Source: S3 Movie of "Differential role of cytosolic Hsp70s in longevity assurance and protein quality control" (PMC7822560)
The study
Budding yeast has four cytosolic Hsp70 chaperones, Ssa1 to Ssa4. The authors remove Ssa1 and Ssa2, overproduce Ssa4 from a strong constitutive promoter (GPD), and test which protein quality control activities, and what lifespan, the cells then have.

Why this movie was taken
It is one of a set of time lapses of different strains recovering from heat shock. This one shows ssa1Δ ssa2Δ cells overproducing Ssa4 (PGPD-SSA4). The cells carry guk1-7-GFP (green), a misfolding protein used as a reporter of protein aggregation. They were heat shocked at 42°C for 30 min, washed, placed on agar pads and imaged at 30°C on a Zeiss inverted fluorescence microscope with Apotome and a 100x oil objective. Z-stacks were taken; how they were combined for the movie is not stated. Single panel, 12 frames, one every 10 min, from 10 to 120 min after the end of the heat shock (time printed in the frames). No scale bar is visible.

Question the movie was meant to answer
How do the distribution and brightness of guk1-7-GFP within these cells behave during recovery, and do they change over time?

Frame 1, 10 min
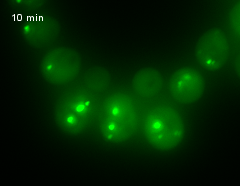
These budding yeast cells are ten minutes out of heat shock and already hold much of their misfolded guk1-7-GFP in a few compact inclusions, while a soluble or finely dispersed pool still fills the cytoplasm. Guk1-7 is a mutant guanylate kinase that loses its fold at 42°C. In wild-type yeast, Ssa1 and Ssa2 with their Hsp40 partners bind such proteins, help gather small aggregates into larger deposits, and recruit the disaggregase Hsp104, which threads polypeptides out for refolding or proteasomal degradation. Here Ssa1 and Ssa2 are missing and the normally stress-induced Ssa4 is overproduced, so the recovery tests whether Ssa4 can support that work.

Most cells carry one to three foci. The three cells with the brightest inclusions each have one or two dominant deposits plus smaller satellites, suggesting that aggregates have been gathered only partly, though one frame cannot show whether they are merging or dissolving. Two small, dim cells show no clear focus; they may contain less reporter, have inherited no aggregate, or have cleared it. Without a nuclear or vacuolar marker, the inclusions cannot be assigned to a particular compartment. If Ssa4 works here, foci should become fewer and fade over two hours.

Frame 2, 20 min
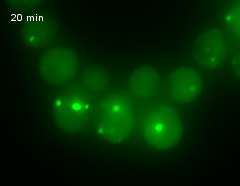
The cells are probably already dispersing or consolidating the smaller guk1-7-GFP aggregates, while large inclusions persist. The lower right cell of the bright trio has lost its satellites but kept one strong deposit. Its middle neighbour has a dimmer main focus and weaker foci near its edge. The left cell of the trio keeps its large deposit and satellite, while its other visible focus now lies at the periphery. Outside the trio, one cell has lost its only visible focus and another is down to a single faint one.

Small aggregates expose more surface per unit of protein, so Hsp70 and Hsp104 could plausibly clear them sooner; fusion with the large deposit would also remove satellites. The cytoplasmic pool stays at least as bright, which argues against wholesale reporter degradation but does not prove solubilisation. The foci are mobile, and new ones appear in cells at the right border, so drift out of focus could explain some losses.

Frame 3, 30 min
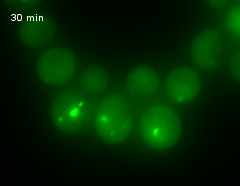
The cells show fewer and dimmer guk1-7-GFP aggregates for a second interval, which could mean dissolution, movement out of focus, or both. The upper left cell's distinct focus is no longer visible, the two cells at the right border lose their discrete foci, though the upper one still glows strongly at its edge, and their oval neighbour's two foci give way to a faint patch at its margin. The cell above the trio's right member keeps one weak peripheral focus. No larger deposit appears in these cells, so fusion is a poor explanation. Losses on both sides of the field at once could come from a small change of focal plane: a faint patch now shows at the edge of a cell that looked clear at 20 min. Nothing here reports which chaperone is acting, and in ssa1Δ ssa2Δ cells overproduced Ssa4 does not restore Hsp104 recruitment to aggregates [PMC11785122], so ordinary Hsp104-driven disaggregation should not be assumed.

The trio lags, consistent with a larger aggregate load. Its middle cell has a dimmer main deposit and fainter small foci; the right cell's deposit looks smaller but stays bright. The left cell keeps its large inclusion and close satellite, which have not merged, while its third focus weakens. The cytoplasmic pool persists, so reporter is not being broadly degraded.

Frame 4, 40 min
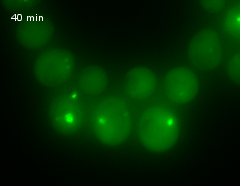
The cells still carry persistent guk1-7-GFP deposits, and these move freely enough to complicate any count of clearance. In the right cell of the trio, the single bright deposit travels from near the centre toward the cell edge and stays compact. In the left cell, the satellite moves away from the large inclusion to the periphery. Their earlier closeness was therefore not the start of a merger, and the two are probably not firmly tethered; no bud outline is visible around the satellite.

Smaller aggregates change in both directions. The middle cell's lower focus is no longer visible, the left cell's third focus is barely visible, and the focus in the cell above the trio's right member weakens again. Against this, a bright focus returns in a right-border cell and two faint ones appear in the cell above the trio's left member. Slow dissolution in some cells is possible, but foci moving in and out of focus, or renewed aggregation, would look the same. The largest deposit keeps its size, although its core is too bright for the image to register a modest loss.

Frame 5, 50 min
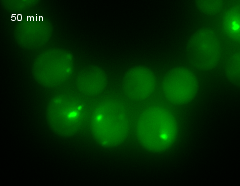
The cells make little net progress in clearing guk1-7-GFP over this interval; aggregates mainly move around, and several return to view. The right cell's deposit travels about a third of a cell diameter along the same flank of the cell without visibly shrinking. The left cell's satellite comes back close to the large inclusion, still separate, while that inclusion looks elongated. It may be a cluster of adjoining aggregates seen from a new angle or one being deformed; fusion or fission cannot be read from this frame.

The middle cell's main deposit is more compact and brighter, and a focus reappears at its lower edge, so its absence at 40 min was probably not clearance. Peripheral foci also strengthen in the cell above the left member, and the upper right-border cell shows a bright, lobed deposit, now more fully in view. Only the cell above the right member clearly loses its focus, after a stepwise decline from two bright foci at 10 min. Ssa4-supported dissolution thus remains possible there, but if active it is slow on large deposits. The diffuse pool persists.

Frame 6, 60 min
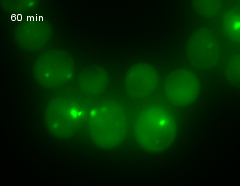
The cells still hold their main guk1-7-GFP deposits an hour into recovery, and the aggregates keep shifting position with little net clearance. In the right cell of the trio, the deposit swings back about a third of a cell diameter, still compact and bright, and a faint second focus shows at the opposite end. Such back-and-forth movement looks more like wandering than directed transport. In other yeast work aggregate motion has been modelled as slow random diffusion, but that is disputed, because some inclusions hardly move and large ones may be tethered to the nucleus or vacuole [PMC4117435].

The left cell's large inclusion now abuts its satellite near the cell edge. They remain distinguishable, so this could be early coalescence or overlap along the viewing axis, and their separation at 40 min argues for caution. The middle cell's main deposit reaches the periphery, its lower focus disappears and a faint one shows near the top. Faint foci also show again in the right-hand oval cell, so poor visibility probably explains part of the earlier losses. The cytoplasmic pool is slightly dimmer in several cells, which could reflect bleaching, focus or modest turnover.

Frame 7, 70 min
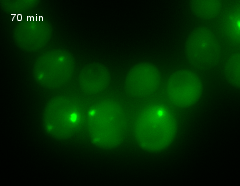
The left cell of the trio may now be consolidating its guk1-7-GFP: the large inclusion and abutting satellite of 60 min appear as one compact, slightly elongated body. Coalescence would fit, but the body is no larger than the pair, and one aggregate lying above the other would look the same; continued unity in later frames would favour fusion. The same cell's third focus remains at the opposite edge, so gathering is incomplete.

Elsewhere the aggregates mostly relocate. The right cell's deposit moves toward the cell edge without fading, and the middle cell keeps its peripheral deposit while a weak focus shows again at its lower edge. The cell above the left member still has two foci, now in different places. A faint focus returns in the upper left cell, supporting lapses in visibility over clearance there. By contrast, the three cells above the trio's middle and right members stay free of foci, with diffuse reporter retained. Ssa4 therefore has not produced rapid clearance of large deposits.

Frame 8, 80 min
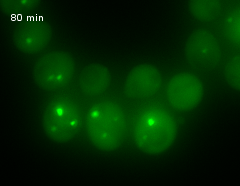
The cells keep their guk1-7-GFP aggregates as separate, mobile bodies, with no clear sign of lasting consolidation or net clearance. In the left cell of the trio, the single body of 70 min is two again: the large inclusion now sits toward the top of the cell and the satellite near its side, so the 70 min merger was most likely overlap. Aggregates can evidently come close without fusing, perhaps because their surfaces do not stick readily or are coated by chaperones, though this reporter cannot show which.

The neighbour above it has its two foci almost side by side, and the same caution applies there. The right cell's deposit moves inward without obvious loss, and the middle cell's main deposit persists while its lower focus shifts inward. The upper left cell's focus is brighter, further evidence against clearance there. The right-border cell's bright deposit is lost from view, but it lay at the image edge. Three cells remain free of visible foci, so the cell-to-cell difference in aggregate load endures.

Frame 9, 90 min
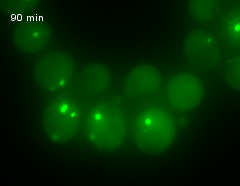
Some of these cells now appear to be budding, which suggests they are resuming the division cycle although aggregates persist around them. One small, dim, round body lies between the middle trio cell and the focus-free cells above it, closest to the middle cell; the nearest focus-free cell also tapers toward it. Another lies beside the right trio cell and below the focus-free cell above that, where only a trace showed at 80 min. Heat shock is known to arrest yeast transiently in G1 [PMC3079750], so new buds would fit recovery of growth without aggregate clearance across the group. Neither body holds a visible focus, but no bud neck can be seen, so the mothers, and whether they carry aggregates, cannot be assigned.

The deposits themselves persist. The middle cell's main inclusion is more compact and brighter, and the left cell's satellite moves back toward its large inclusion but stays separate. The upper left cell's focus has brightened again. The right-border cell's bright deposit returns, so its loss at 80 min was not clearance.

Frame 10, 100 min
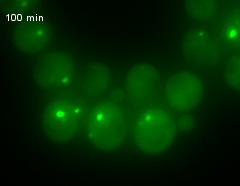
The two buds are growing, so at least two cells in this group have resumed the division cycle. Both buds are clearly larger and rounder, and the right one has brightened. Diffuse guk1-7-GFP fills them but neither shows a focus, so the soluble pool probably passes through the bud neck. Each bud still lies between a deposit-bearing trio cell and a focus-free neighbour, so it cannot be said whether a mother is keeping deposits back or had none to pass on; slow diffusion through a narrow neck could also exclude aggregates without active retention [PMC4347614].

The left cell's satellite has moved away from the large inclusion to the cell margin, where there is a faint surrounding haze. It could be near or entering an out-of-focus bud, but no bud outline is clear. That cell's lower focus is no longer visible, and a faint one appears beside the large inclusion, possibly the same aggregate relocated. The right cell's deposit loses over a third of its excess signal, but after earlier rebounds one frame cannot separate disaggregation from defocus. The other large deposits persist.

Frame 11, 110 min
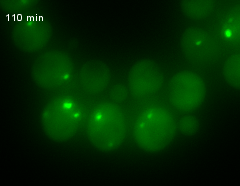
Budding continues, and a third bud is probably joining in. The two established buds are larger and still free of foci. A small, very faint round body now shows beside the cell above the trio's left member; its faint signal runs into that cell without a dark gap, whereas a clear gap separates it from the upper left cell. If it is that cell's bud, a cell still carrying a bright focus has re-entered the division cycle. The parentage of the other two is open: the right one shifts sideways with the focus-free cell above it, but a growing bud pushed outward from the right trio cell would move much the same way, and the middle one nearly touches several cells.

The aggregates persist. In the right trio cell, two modest foci replace one dominant deposit with a faint companion, and the dominant focus is dimmer for a second interval; disaggregation or fragmentation could cause this, but so could a change of focal depth. The left cell's large inclusion reaches the periphery, slightly lobed, with its satellite still separate and a faint focus at the opposite edge. The middle cell keeps its main deposit, somewhat dimmer, while a faint focus appears near its lower edge. Any Ssa4-supported clearance remains incomplete at 110 min.

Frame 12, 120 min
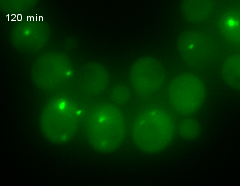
Two hours into recovery, the cells keep growing but have not cleared their guk1-7-GFP. The left trio cell still carries a bright deposit plus smaller foci, and its satellite sits at or just beyond the cell outline, either at the cortex or in an unresolved bud. The middle cell keeps a deposit, now dimmer, and a fainter lower focus. The upper left, right-hand oval and right-border cells also keep theirs, and the oval cell's focus has strengthened since 80 min, which could be renewed aggregation or a return to focus. The right trio cell is the best late candidate for dissolution: its dominant focus has fallen for three intervals, to about a fifth of its 90 min signal, while the left cell's inclusion stays bright. Defocus remains possible.

The two larger buds grow without foci, the right one to about half the diameter of the cell above it. That bud and both neighbouring cells shift down together, so the movement does not identify its mother. The faint third bud beside the cell above the trio's left member is clearer.

Persistent inclusions and incomplete clearance fit reported evidence that overproduced Ssa4 does not restore Hsp104 recruitment to aggregates in cells without Ssa1 and Ssa2 [PMC11785122]. This movie alone cannot show Hsp104 binding, and judging partial rescue needs the companion strains.

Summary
Heat at 42°C unfolds guk1-7-GFP, and yeast cells gather it into inclusions. In wild type, Ssa1/Ssa2 with Hsp40s help bring in Hsp104 to dissolve them; overproduced Ssa4 is reported not to restore Hsp104 recruitment [PMC11785122]. At 10 min most cells here hold one to three foci against a diffuse cytoplasmic pool. The signal in visible foci drops by about 60% by 30 min, then shows no further lasting fall. Part of the early loss is not clearance: three outer cells lose their foci between 20 and 30 min and show them again later, through refocusing or renewed aggregation. From 40 min the large deposits wander, approach and separate; an apparent merger at 70 min had come apart by 80 min. The cell above the trio's right member dims stepwise and shows no focus from 50 min, so it is the best candidate for clearance. Two buds become clear at 90 min and grow without foci; their mothers cannot be assigned. A faint third bud appears by 110 min beside a focus-bearing cell. At 120 min several cells keep bright deposits.

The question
The movie answers the question partly. Guk1-7-GFP stays divided between diffuse reporter and a few inclusions: the inclusions change position repeatedly (40, 70, 90 min), but most cells that start with deposits still have some at 120 min. Brightness falls convincingly in few places: the cell that becomes focus-free by 50 min, and the right trio cell, whose bright deposit falls to about a fifth from 90 to 120 min. The left trio cell stays bright, the middle one fluctuates and ends dimmer, and the diffuse signal declines by roughly 10–25% in most initially focus-bearing cells. Clearance is therefore partial and slow. In the companion movies, focal signal falls by about 70% over two hours in wild type, rises in ssa1Δ ssa2Δ and stays level in hsp104Δ. The Ssa4 cells lie between wild type and the double mutant, which suggests partial rescue, but each movie shows one small group. Saturated deposit cores, focus, bleaching and unknown z-processing prevent rates.

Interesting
1. Inclusions touch without lasting fusion (left trio cell, 60–80 min). They may have solid or chaperone-coated surfaces, or belong to different compartments. I am fairly sure they stayed separate, but unsure why. Fast 3D imaging with nuclear and vacuolar markers, plus FRAP, would test this.

2. Budding resumes while aggregates remain in the group. Two buds lie between a loaded trio cell and a focus-free cell; the faint third adjoins a cell with a focus. Aggregate load may therefore not block re-entry into the cycle, or only light loads may permit it. Confidence is low because no bud neck is visible. A bud-neck marker and time to budding against inclusion load in many cells would test it.

3. Neighbouring cells differ lastingly in aggregate load, and foci vanish for good in one cell but return in others. Age, reporter level or Ssa4 level could explain this. The difference in load is clear, its cause unknown. Bud-scar staining and tagged Ssa4, measured with total reporter per cell in full z-stacks, would separate these and show which losses are real.

